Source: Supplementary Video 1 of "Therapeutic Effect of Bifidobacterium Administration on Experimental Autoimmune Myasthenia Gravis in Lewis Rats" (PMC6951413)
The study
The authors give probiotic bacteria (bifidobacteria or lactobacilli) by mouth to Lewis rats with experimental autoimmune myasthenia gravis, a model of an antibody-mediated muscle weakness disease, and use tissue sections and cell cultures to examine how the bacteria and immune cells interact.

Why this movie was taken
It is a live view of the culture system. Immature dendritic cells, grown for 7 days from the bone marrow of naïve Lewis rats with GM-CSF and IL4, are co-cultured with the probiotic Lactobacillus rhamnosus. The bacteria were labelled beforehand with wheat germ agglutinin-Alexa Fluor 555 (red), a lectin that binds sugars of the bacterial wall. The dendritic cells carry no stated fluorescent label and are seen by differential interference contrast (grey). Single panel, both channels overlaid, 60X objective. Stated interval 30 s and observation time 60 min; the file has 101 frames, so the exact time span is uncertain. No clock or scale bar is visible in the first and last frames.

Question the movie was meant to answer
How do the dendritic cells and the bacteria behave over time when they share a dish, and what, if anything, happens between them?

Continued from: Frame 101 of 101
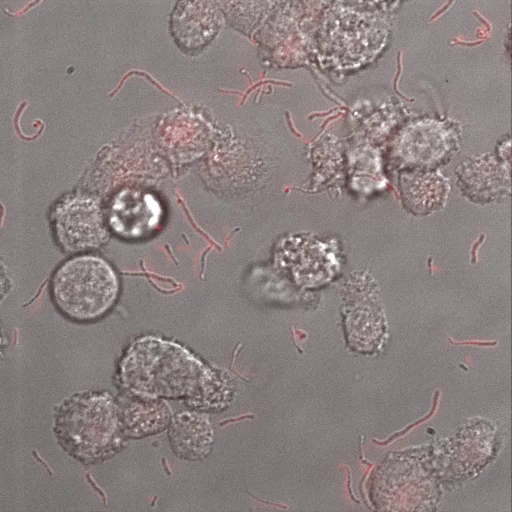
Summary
Immature dendritic cells sample microbes by extending actin-driven veils and ruffles, gripping what they touch and trying to close membrane around it. *L. rhamnosus* has no flagella, so its chains reach the cells by drift. Times assume 30 s per frame, about 50 min in total; a companion movie with the same stated interval and 60 min has 121 frames, so this file probably covers less than the stated hour. Contact and intracellular-looking label were already present at the start. By frame 24 (about 12 min), a central cell held a chain that a second cell also touched. Near frame 28 (14 min), a chain pinned between two upper cells joined one on the central cluster, and this bridge lasted to the end. Neighbours repeatedly touched and released the central chain. The central cell covered up to about half of its exposed part near frame 66 (33 min) and again, more briefly, at frame 79 (39 min), backing off within a few frames each time. At the border between two flattened cells, a chain became a compact spot within folded membrane by frame 100 (50 min), the nearest approach to uptake. Most contacts were brief, a few grips lasted throughout, and individual cells cycled between rounded and spread.

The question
The movie answers the question partly. It clearly shows dendritic cells and bacteria making contact: many chains drift past or touch briefly, while a few stay attached as cells probe, spread and retract (frames 1, 24, 41, 79 and 101). Internalisation is suggested by labelled streaks and patches within flattened cells (69, 79, 100 and 101) and by the folded border (100), but no chain is followed from outside to a closed compartment. One label-bearing cell's central signal rose by about 40%, but over the whole cell only by about a fifth, mostly as it rounded up, so gathering of label already there explains more than new uptake. In the spread cell beside it, label appears largely as a bright round cell slides off it. A single plane cannot separate enclosed from overlapping bacteria, and diffuse label could be shed lectin. The movie cannot show whether the cells mature or become tolerogenic. Without a bacteria-free control, it also cannot show that bacteria cause the ruffling.

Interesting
First, long chains are shared: one seems to contact up to four cells (frame 84), and joined chains tie two cell groups together from about frame 28. Sharing and length may stall phagocytic cup closure. In other work, human dendritic cells took up a long-chain *Lactobacillus casei* mutant only weakly (PMC9319067), and macrophages formed incompletely sealed phagosomes on long fungal hyphae (PMC5897098). I am confident of the bridge, moderately sure of the four-cell chain, less of the effect here. Compare gently separated single rods with chains, using three-dimensional imaging with membrane and actin markers.

Second, the large granular cell keeps a chain at its margin throughout (frames 1–101), so binding and uptake may be separable. Human dendritic cells likewise bound *L. rhamnosus* JB-1 efficiently but internalised it late, with binding partly through DC-SIGN (PMC4376398); whether this strain and rat cells share that is unknown. I am confident that the chain persists, but not that it is receptor-bound. The lectin itself could bridge bacteria to dendritic cell sugars, so test genetically fluorescent bacteria without lectin, and distinguish surface from internal rods with an impermeant antibody.

Third, the strand beside the central cluster usually looks poorly labelled except near its tip (frames 41 and 79), yet label sometimes runs further along it (61 and 100), so tilt and focus explain part of this. Growth after labelling, uneven wall sugars or lectin loss remain possible; a free looped chain kept about the same span from start to end, so growth during the movie is unlikely to be large. Relabel chains with a second lectin colour and follow them in three dimensions without dendritic cells, with growth blocked or allowed.

